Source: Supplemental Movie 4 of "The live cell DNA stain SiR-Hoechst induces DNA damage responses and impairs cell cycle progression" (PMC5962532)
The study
The authors treat cultured human cells with the far-red DNA dye SiR-Hoechst (SiR-DNA) at several concentrations, or with DMSO as control, film them for 18-19 h, and follow the cell cycle using Cyclin B1, a cell cycle protein whose amount and location change as cells approach and pass through division.

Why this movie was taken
It is the lowest dye concentration of the series, 0.25 µM; companion movies show DMSO, 1 µM and 0.5 µM. The cells are asynchronous hTert-RPE1 (non-transformed human line) expressing Cyclin B1-EYFP from its endogenous locus. The dye was added 2 h before imaging and kept on throughout. Single panel: Cyclin B1-EYFP appears green and SiR-Hoechst-stained DNA red (colours inferred from the frames). Confocal microscope, 20x air objective, about 8 min between frames; the file has 61 frames, so it probably covers only part of the recording. No clock is printed. Scale bar 50 µm.

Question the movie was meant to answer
At this dye concentration, how do the level and location of Cyclin B1 change over time in individual cells, and do those cells divide?

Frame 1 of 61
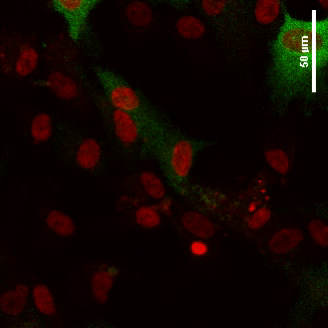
Whether a G2 cell divides depends on Cyclin B1, the activating partner of CDK1. In cycling human cells, Cyclin B1 builds up from S phase through G2, is kept mainly in the cytoplasm by continual nuclear export, enters the nucleus as mitosis begins, and is destroyed by APC/C from metaphase, staying low through G1. Because the EYFP tag is on the endogenous gene, its signal follows this natural cycle. SiR-Hoechst binds the DNA minor groove, so it might also disturb the DNA. In RPE1 cells with working p53, DNA damage in G2 can drive Cyclin B1 into the nucleus and then cause its loss without mitosis. The test is therefore whether nuclear entry leads to chromosome condensation and division, or to disappearance of Cyclin B1 from an undivided cell.

The population is unsynchronised. Most nuclei sit in cells with almost no Cyclin B1, probably G1 or early S. Two cells at the upper edges hold abundant, mainly cytoplasmic Cyclin B1, as expected in G2, while elongated cells near the centre hold less and are probably in late S or early G2. Apart from one small, compact, intensely stained body lacking Cyclin B1, probably a dying cell, the nuclei are smooth ovals, so no cell is recognisably in mitosis.

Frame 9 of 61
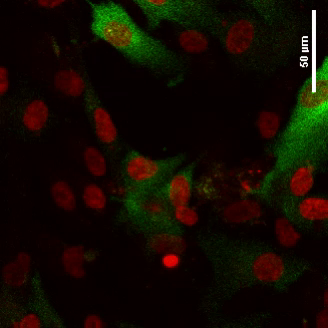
The two cells richest in Cyclin B1 are still in G2 after about an hour, and neither has committed to mitosis. In both, Cyclin B1 stays stronger in the cytoplasm than over the nucleus, so export probably still outpaces import. The upper cell migrates fully into view. The right-hand cell travels about 35 µm along the edge of the field, its nucleus partly cut off for some of the way, and stretches into a long process instead of rounding up. Both nuclei remain smooth ovals where they can be seen. Neither fate has begun, since Cyclin B1 has neither moved wholesale into a nucleus nor disappeared. An hour is too short to call this an arrest, because Cyclin B1 normally accumulates over several hours of G2.

The central cells shift into a tighter group and keep moderate Cyclin B1, with no clear rise. A cell at lower right moves into view with weak cytoplasmic Cyclin B1, probably early G2. The compact, Cyclin B1-negative body has not changed form, which fits a dead or dying cell better than a mitotic one. Active migration shows that the dye has not stopped these cells from moving.

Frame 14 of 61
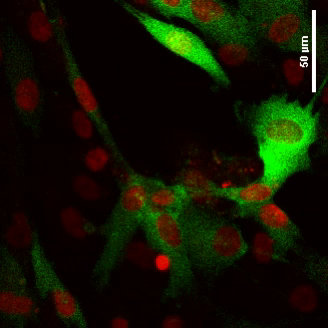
The two Cyclin B1-rich cells move deeper into G2, and the upper one may be starting to switch out of it. The right-hand cell pulls in its long process and gathers into a shorter body, with the strongest Cyclin B1 in the narrow region beside its nucleus. Much of this brightening is probably not new protein: retraction packs the same Cyclin B1 into less area, and every cell's signal swings by about a quarter between neighbouring frames, this one being bright. Its nucleus stays a smooth oval with clearly less Cyclin B1 than the cytoplasm. Small bright points at the nucleus in the intervening frames are probably Cyclin B1 on centrosomes, where it is known to collect in late G2.

The upper cell narrows into a spindle shape, and signal over its nucleus climbs from about 0.6 of the cytoplasmic level to match it, mostly in the last 16 min. This could be early nuclear entry, or cytoplasm overlying the nucleus in a thicker cell; the chromatin shows no condensation.

Several central cells and one at the lower left also look richer in Cyclin B1, consistent with continuing S-to-G2 progress in dye. Two overlapping central nuclei simply slide past each other; neither has divided.

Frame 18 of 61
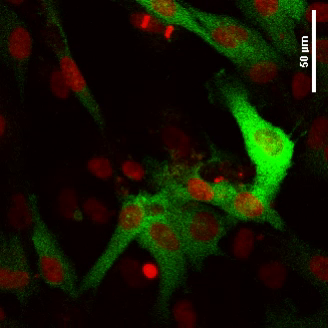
The upper Cyclin B1-rich cell commits to mitosis and reaches anaphase, so a G2 cell can divide its chromosomes in 0.25 µM dye. Within one 8-min step it rounds up and Cyclin B1 floods its nuclear region, which favours early nuclear entry as the reason for the nuclear signal at frame 14. Active CDK1 then probably drives nuclear envelope breakdown and condensation: the DNA forms a plate across a round, Cyclin B1-filled cell. Cyclin B1 dims while the chromosomes are still together, and now two parallel chromosome sets stand about 15 µm apart with almost no Cyclin B1 around them. This order fits APC/C acting once the spindle checkpoint is satisfied, destroying Cyclin B1 and, probably, securin to release the sister chromatids. Nuclear entry to anaphase takes about 24 min, close to normal for RPE1, so no long checkpoint delay is evident. Cytokinesis is not yet visible.

The right-hand cell remains in G2, migrating with a smooth nucleus and mostly cytoplasmic Cyclin B1.

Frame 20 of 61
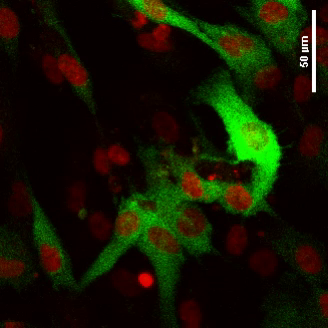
The divided cell leaves mitosis: it has moved from anaphase into telophase within about 16 min. Its two chromosome sets stay about 15 µm apart but lose their sharp bar shape, becoming broader and dimmer. This fits falling CDK1 activity after Cyclin B1 destruction, which lets phosphatases reverse mitotic phosphorylation so that chromatin can decondense and nuclear envelopes re-form. Cyclin B1 stays near background around both sets, as expected while APC/C remains active into G1. Two daughter nuclei are therefore forming, but with no membrane label and little Cyclin B1 left to outline the cell, cytokinesis cannot be confirmed.

The right-hand cell remains in G2. Its cytoplasm is still much richer in Cyclin B1 than its nucleus, and its chromatin is uncondensed. It bends around a Cyclin B1-poor region containing small DNA-stained fragments, probably remains of a dead cell, so it is still adherent and motile rather than rounding. The central cells keep moderate, cytoplasmic Cyclin B1.

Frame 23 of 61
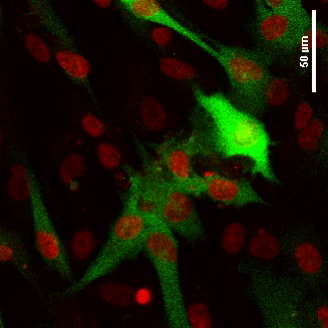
The divided cell now behaves as two separate daughters, which makes completed cytokinesis very likely. Their nuclei, about 15 µm apart in telophase, move to roughly 30 µm apart within 16 min and about 40 µm by 24 min, too far for two nuclei still held in one compact cell. One daughter nucleus becomes a smooth, rounded shape with almost no Cyclin B1, consistent with a re-formed nucleus entering G1 while APC/C stays active; its sister, rounded when last seen whole, is now almost out of the field. The oval nucleus close to the remaining daughter is an undivided neighbour that lay beside the chromosomes in anaphase. The daughters are probably re-adhering and crawling apart, though a thin bridge between them would not show here.

The right-hand cell may be starting its switch out of G2. It retracts both ends into a shorter body, and Cyclin B1 over its nucleus rises. Thicker cytoplasm above and below could explain part of this, and near-saturated cytoplasm hides the true ratio. Unlike the first cell, it has not rounded up or condensed its chromatin, so this could be early prophase or the nuclear retention that precedes loss without mitosis. The central cells remain unchanged, with moderate, cytoplasmic Cyclin B1.

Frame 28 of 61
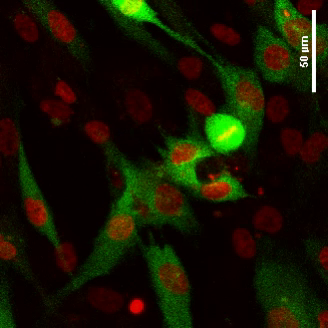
The second Cyclin B1-rich cell takes the mitotic route and reaches metaphase, so its nuclear Cyclin B1 at frame 23 was early mitotic entry, not the retention that precedes loss without division. Its chromatin becomes uneven and lobed as Cyclin B1 spreads over the nuclear region, then the chromosomes gather into a rough bar by about 32 min and a tight plate by 40 min. Meanwhile the cell draws in its processes and rounds up, giving the spindle room to work. CDK1–Cyclin B1 probably drives both changes.

Cyclin B1 is still near saturation around the plate. It looks slightly less intense than 8 min earlier, but all cells dim a little in this frame, so the start of its destruction cannot be read here. The sisters have not yet separated, which fits a spindle checkpoint that is still active or only just satisfied.

Cyclin B1 also rises in the two cells bordering the dead-cell remains, but stays cytoplasmic, consistent with G2 progress. In the elongated cell at the upper edge it increases over the nucleus too, possibly early nuclear entry, without visible condensation.

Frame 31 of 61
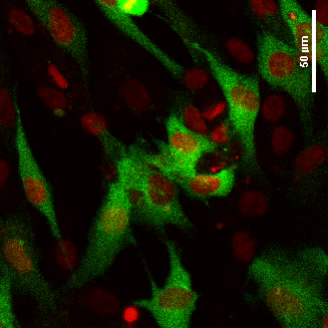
The second cell splits its chromosomes and begins to leave mitosis, so two of the two cells followed from G2 have now segregated their DNA in this dye. Within 8 min of the metaphase plate, its Cyclin B1 falls from near saturation to near background and two chromosome sets lie about 15 µm apart. A loss this fast, together with sister separation, fits APC/C-driven proteolysis once the spindle checkpoint is satisfied; the frames are too far apart to show which came first here. Over the next 16 min the sets stay about as far apart while the lower one broadens, consistent with telophase and early decondensation. Cytokinesis is not resolved.

The upper-edge cell becomes the third to enter mitosis: it withdraws its long process, rounds up, and now shows compact chromatin within very bright Cyclin B1. Its nuclear signal at frame 28 was therefore probably mitotic entry, though the image edge cuts off its chromosome arrangement.

The cells beside the dead-cell remains keep bright, mainly cytoplasmic Cyclin B1 and smooth nuclei, so they are probably still in G2.

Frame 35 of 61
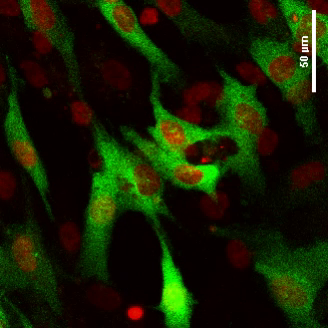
The third cell, at the upper edge, goes through anaphase. Within 8 min its bright Cyclin B1 is gone, leaving a condensed chromosome bar that shortens and broadens over the next 24 min as in telophase. Its sister set is probably outside the field. Such abrupt loss fits APC/C-driven destruction. The second cell's daughters also lose their bar shape and dim as their chromatin decondenses, with almost no Cyclin B1, consistent with G1 entry.

A fourth cell, at the lower edge, now switches toward mitosis. It first narrows while its nucleus stays poorer in Cyclin B1 than the cytoplasm; nuclear signal then rises, and in the last 8 min Cyclin B1 floods the nucleus. That speed suggests CDK1–Cyclin B1 feedback accelerating import over export. Condensation is not discernible under the bright signal, so division remains to be shown.

The cells beside the dead-cell remains stay in probable G2: Cyclin B1 is mainly cytoplasmic, though the upper one's nucleus looks more mottled, possibly early prophase.

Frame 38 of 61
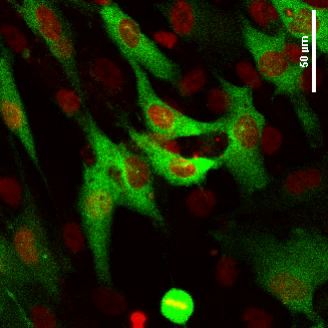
The fourth cell completes the switch into mitosis and reaches metaphase, so its nuclear flood of Cyclin B1 was mitotic entry. Nuclear signal first exceeds the cytoplasm's. Over the next 8 min the cell retracts and rounds while its chromatin gathers into a broad, uneven mass; 8 min later a tight plate crosses a sphere about 20 µm wide. Only a faint thread, probably a retraction fibre, marks its withdrawn process. Cyclin B1 is still near saturation around the plate, as it was in the second cell, so APC/C has probably not yet destroyed much, perhaps because the spindle checkpoint has only just been satisfied or is still active.

The cells beside the dead-cell remains keep mainly cytoplasmic Cyclin B1 without condensing, which weakens my early-prophase suggestion for the upper one. Several central cells show a small bright point at the nucleus, probably centrosomal Cyclin B1 in G2. In the lower-left cell of the central group, nuclear signal matches the cytoplasm but neither surges nor disappears, leaving its fate open.

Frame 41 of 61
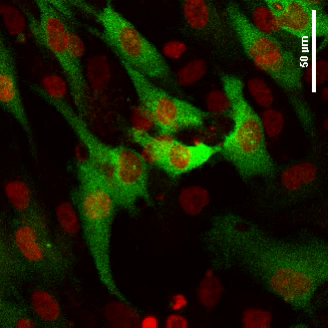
The fourth cell destroys its Cyclin B1 and separates its chromosomes within 8 min of the bright metaphase plate, so all four cells followed into mitosis have now segregated their DNA. Its near-saturated Cyclin B1 drops to background as two chromosome sets appear roughly 15 µm apart, which means the checkpoint was satisfied soon after the plate formed. The abruptness fits APC/C-driven proteolysis, although saturation could have hidden the start of the loss. From nuclear flood to anaphase takes about 32 min, with no sign of a long arrest. Over the next 16 min the sets broaden from bars into rounder masses, probably telophase nuclei; cytokinesis is not resolved.

The cells beside the dead-cell remains are still in probable G2. The upper one withdraws its process from its neighbour and looks slightly dimmer, but no more so than other cells in the field, so its Cyclin B1 has not measurably fallen. The lower one's nucleus rounds and gains some signal without condensing. In the lower-left central cell, nuclear Cyclin B1 still neither surges nor disappears.

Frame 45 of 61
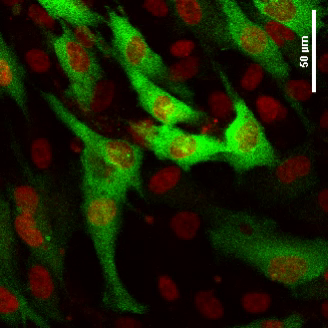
The G2 cells around the dead-cell remains move closer to mitosis, but none commits to it over this half hour. The cell to the right of the remains draws its upper process into a thin thread and gathers its body, and its Cyclin B1 brightens more than in other cells. Continued synthesis probably contributes, though packing the protein into a thicker cell would also raise the signal. Small bright points persist over its nucleus, probably centrosomes in late G2. The upper cell gains a little too. The lower cell spreads toward its right-hand neighbour as its most intense Cyclin B1 patch fades, more likely thinning than proteolysis. All three nuclei gain some signal but stay smooth and poorer in Cyclin B1 than the cytoplasm, without a mitotic surge.

Where the fourth cell divided, a compact chromatin mass becomes a smooth oval nucleus without Cyclin B1, probably a daughter entering G1. In the lower-left central cell, nuclear Cyclin B1 still matches the cytoplasm without surging or disappearing. Near the upper right edge another cell narrows while its nuclear Cyclin B1 climbs slowly to about three-quarters of the cytoplasmic level, so nuclear signal can also rise gradually here.

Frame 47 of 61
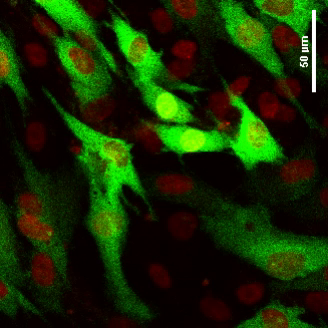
Two of the G2 cells bordering the dead-cell remains, the upper and the lower, now switch toward mitosis almost together. Nuclear Cyclin B1 first rises modestly, with the nucleus still patchy and no richer than the cytoplasm, then within the last 8 min it floods both nuclei and exceeds the cytoplasm. In the upper cell the cytoplasm dims as the nucleus fills, pointing to relocation of existing protein rather than new synthesis. CDK1–Cyclin B1 feedback is probably favouring import over export, as suggested for the fourth cell. Both nuclei keep sharp, smooth outlines, so their envelopes are probably intact, as in prophase. The lower cell draws in its margin, leaving a fine thread, but neither has rounded up. Condensation is masked, so division remains to be shown.

The right-hand neighbour keeps very bright cytoplasm and a mottled nucleus without a surge, suggesting that Cyclin B1 abundance alone does not set entry time. In the lower-left central cell, nuclear Cyclin B1 still neither surges nor disappears. The cell near the upper right edge differs from both patterns: its nuclear signal has crept up nearly to the cytoplasmic level, without a sudden flood or condensation. Slow import, or cytoplasm stacked over the nucleus as the cell narrows, could explain this.

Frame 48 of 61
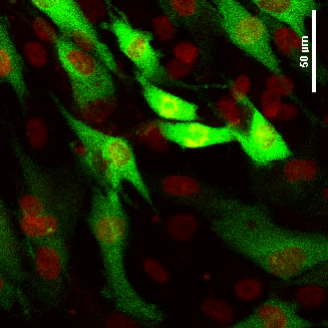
The upper and lower cells beside the dead-cell remains pass from prophase into prometaphase together, so nuclear Cyclin B1 has again led to mitosis. Within 8 min their smooth nuclear outlines disappear and chromatin gathers into an uneven ring around a DNA-poor centre. Cyclin B1 no longer stands out in the nucleus: the surrounding cytoplasm brightens, most clearly in the upper cell, as expected if envelope breakdown lets the nuclear pool mix back through the cell. Shortening of the cell probably adds to that brightness. In other RPE1 work, early prometaphase chromosomes form such a ring around the growing spindle, which exposes kinetochores to microtubules; that is probably happening here. Neither cell has rounded fully, so rounding lags behind breakdown.

Their right-hand neighbour gains Cyclin B1 over its nucleus, strongest on one side. This may be the start of its own entry, or thicker overlying cytoplasm, since its chromatin shows no ring or plate.

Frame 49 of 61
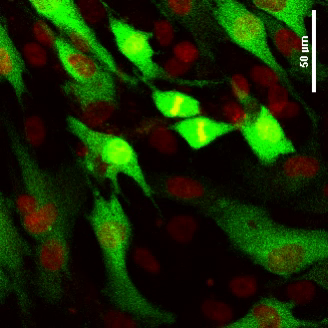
The upper and lower cells beside the dead-cell remains go from prometaphase to metaphase together. Within 8 min, each chromosome ring closes into a tight plate. Microtubules have probably captured the kinetochores and pulled the chromosomes to the spindle equator. Both plates lie across the cell's long axis, so the spindles probably point along it, although neither cell is fully round and the lower one keeps a tapering process. Cyclin B1 stays near saturation around the plates, so APC/C has probably not yet destroyed much. Their matched timing could mean they are sisters, but their birth was not seen.

Two more cells now begin mitotic entry: one just above the pair, and one to their lower left that wraps around small DNA-stained bodies. In each, nuclear Cyclin B1 goes from below the cytoplasmic level to above it in one step, consistent with the import feedback seen earlier. Neither has rounded up, and condensation is masked.

The right-hand neighbour's Cyclin B1 now rises across the whole nucleus, favouring its own entry over thick cytoplasm.

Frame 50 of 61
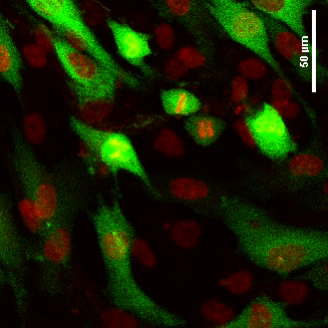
The lower cell of the pair enters anaphase while the upper one, a few minutes behind, is caught destroying Cyclin B1 with its plate still intact. Both cells round further, which should concentrate the protein, yet Cyclin B1 falls by at least a third in the upper cell and by about three-quarters in the lower, while neighbouring cells stay near saturation, so proteolysis explains the dimming better than dilution. The residue still outlining the lower cell shows that its sisters part before destruction is complete. Together the two cells support the order inferred earlier: APC/C acts in metaphase, then sister chromatids separate. The lower cell's two chromosome sets are only about 5 µm apart, an earlier anaphase than any caught so far, and they part along the former long axis, as its plate predicted.

The cell above the pair and the one to its lower left lose their smooth nuclear outlines, and their chromatin becomes uneven, probably marking envelope breakdown and prometaphase. The right-hand neighbour draws in its edges and its nuclear boundary blurs into bright Cyclin B1, so it is probably following, though saturation hides its chromosomes.

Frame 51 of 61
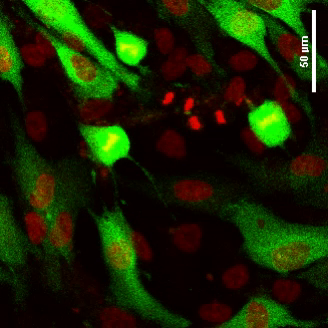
Both cells of the pair have now segregated their chromosomes, so six of the six cells followed from mitotic entry through anaphase have done so in this dye. The upper cell, caught losing Cyclin B1 with its plate intact, now has two chromosome sets about 13 µm apart, and the lower cell's sets have moved from about 5 to 16 µm. Cyclin B1 is near background around both, as expected if APC/C finishes destroying it while the anaphase spindle, probably by elongating, drives the sets apart. Cytokinesis is not resolved.

Three more cells align their chromosomes in near-saturated Cyclin B1, so APC/C has probably not yet destroyed much there. The right-hand neighbour rounds up around a plate, confirming its mitotic entry. The lower-left cell rounds on one side, trailing thin retraction fibres, with a slightly kinked bar. The cell above has a bent bar, so its congression is probably incomplete.

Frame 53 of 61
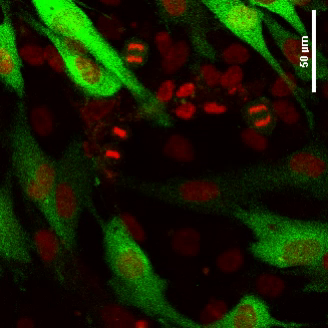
All three aligned cells segregate their chromosomes, making nine of nine cells followed from mitotic entry through anaphase in this dye. The cell above the former pair first straightens its bent bar, completing congression, while the lower-left cell's kinked bar straightens and turns, probably with its spindle. At that point the lower-left cell has already lost part of its Cyclin B1 with its plate intact, whereas the other two remain near saturation. Eight minutes later its chromosome sets are about 14 µm apart with almost no Cyclin B1, while theirs are only 8–9 µm apart in faint residual Cyclin B1. The cell that starts proteolysis first is thus furthest into anaphase, as expected if APC/C triggers both events. The two cells whose nuclear flood was timed took about 32 min to anaphase, matching the fourth cell.

The earlier pair's four chromatin masses broaden, most into ovals, as in telophase; cytokinesis remains unresolved. The lower-left central cell, beneath the dividing one, begins to spread and its nucleus becomes about a quarter poorer in Cyclin B1 than its cytoplasm, so its earlier match probably came from cytoplasm over the nucleus in a narrow cell. In the cell near the upper right edge, nuclear Cyclin B1 instead rises slightly above the nearby cytoplasm, with no surge or condensation: it may be entering slowly, or holding Cyclin B1 in the nucleus.

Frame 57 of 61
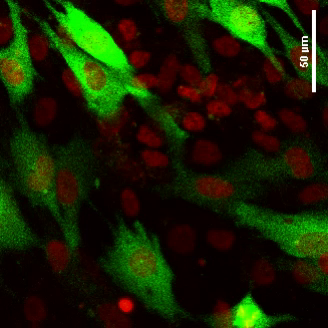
The three cells caught in anaphase complete chromosome separation and form daughter nuclei. Within 8 min, the two with residual Cyclin B1 lose it to near background while their sets move from 8–9 to roughly 12–15 µm apart. Over the next 24 min all six chromosome sets broaden into dimmer, rounded masses, as expected when CDK1 activity falls and chromatin decondenses. The lower-left pair migrates about 20 µm without separating further, so cytokinesis remains unresolved.

Another cell, at the lower edge, enters mitosis. Its nucleus stays poorer in Cyclin B1 than its cytoplasm until the signal floods in within one step; 8 min later the cell contracts around uneven chromatin and loses its nuclear outline, probably in prometaphase.

The elongated upper-left cell shortens, and its nuclear Cyclin B1 now nearly matches its saturated cytoplasm, possibly early entry or simply thickening. The lower-central cell keeps its cytoplasmic Cyclin B1 as it spreads, and its nucleus stays about a fifth poorer, so it is neither degrading the protein nor holding it in the nucleus. The cell near the upper right edge still has nuclear Cyclin B1 at or just above its cytoplasmic level, without condensing.

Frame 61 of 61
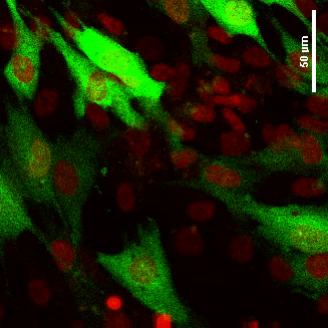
The lower-edge cell completes the mitotic route, making ten of ten cells followed from mitotic entry through anaphase in this dye. Its chromosomes form a plate in bright Cyclin B1, and 8 min later two sets lie about 6 µm apart with only a faint residue of Cyclin B1, as expected when APC/C acts on a satisfied checkpoint. Nuclear flood to anaphase takes about 24 min; the cell then drifts out of view, so its cytokinesis is not seen.

The elongated upper-left cell remains in probable G2. In the dimmer intervening frames its nucleus is still visibly poorer in Cyclin B1 than its cytoplasm, so its near match at frame 57 was probably thickening plus saturation. The lower-central cell keeps its Cyclin B1, mainly cytoplasmic.

The cell near the upper right edge is the least certain. Its nuclear Cyclin B1 has stayed at about the cytoplasmic level for nearly 2 h without condensation, whereas the dividing cells went from flood to anaphase within about half an hour. It could be a slow G2 cell, a thick cell seen through its cytoplasm, or one retaining Cyclin B1 in the nucleus, which in damaged RPE cells comes before its degradation [PMC5418196]. Its Cyclin B1 is not falling. No followed cell clearly lost Cyclin B1 without dividing during these roughly 8 h, so 0.25 µM dye permits mitosis, but several G2 cells remain undecided.

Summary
Cyclin B1 accumulates in G2 cytoplasm, floods the nucleus at mitotic entry, and is lost abruptly around anaphase, probably through APC/C-driven proteolysis. Over about 8 h, ten cells made this passage in dye. The first segregated its chromosomes by 2.3 h (frame 18), and three more followed by about 3.7, 4.1 and 5.1 h. Five neighbours then divided their chromosomes in a burst at 6.5-6.9 h (frames 50-53), and the tenth did so at 7.7 h (frame 59).

In each sequence resolved well enough, Cyclin B1 surged into the nucleus, chromatin condensed into a plate, and Cyclin B1 fell as the sister sets parted. Three cells were caught losing it with the chromosomes still together (frames 17, 50 and 52). Timed cells took roughly 24-32 min from nuclear flood to anaphase. Chromatin then decondensed in Cyclin B1-poor daughters, as expected in G1. Several other cells were still in probable G2 at the end, and one near the upper right edge had held nuclear Cyclin B1 at about the cytoplasmic level for nearly 2 h without condensing.

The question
The movie answers this partly. At 0.25 µM, Cyclin B1 rises in the cytoplasm, enters the nucleus at mitosis and disappears around anaphase. All ten cells that visibly entered mitosis lost Cyclin B1 and segregated their chromosomes, although the third cell's sister set lay outside the field. Frames 14-18, 28-31, 38-41 and 47-53 show this best. Separate daughters were clear mainly for the first cell (frames 22-23), so cytokinesis is otherwise inferred. No followed cell clearly lost Cyclin B1 without dividing, whereas in the companion 1 µM movie a cell held Cyclin B1 in an undivided nucleus for hours and then lost it.

Mitosis itself was not slow: in the companion DMSO movie four cells also took 24-32 min from nuclear flood to Cyclin B1 loss. G2 length, damage and fine segregation errors are not tested. Other work finds severe chromatin bridges in RPE-1 at nanomolar dye, fewer when imaging is less frequent [PMC10509460]; none is obvious here, but this resolution would miss thin ones. The file covers about 8 h of the 18-19 h recording, and early dividers may have replicated their DNA before dye was added. Signal brightness swings by about a quarter between frames, so only larger changes in level are reliable.

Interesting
1. One cell near the upper right edge filled its nucleus slowly: the nuclear-to-cytoplasmic ratio rose from about 0.4 (frame 39) to 0.94 (frame 47) and stayed near or slightly above 1 to the end. Dividing cells instead flooded within about 8-16 min. Damage-induced retention is possible, but two other narrow cells, one lower-central and one at the left edge, also reached parity and then reversed it, the first clearly as it spread, so shape could explain it. Confidence is moderate for the pattern, low for the cause. The rest of the recording, p21 and γH2AX staining, and optical sections would decide.

2. Five neighbours entered mitosis almost together, two in near-perfect step (frames 47-53). They could be sisters or cousins inheriting cell-cycle timing, or chance could explain it. The synchrony is clear, its origin unknown. Longer lineage tracking, compared with randomly paired neighbours, would decide.

3. The synchronous pair aligned plates across their long axes before rounding fully, and the lower cell divided along its axis (frames 49-50). Retained adhesions may orient the spindle. Confidence is low with two cells; micropatterned substrates and spindle labelling would test it.

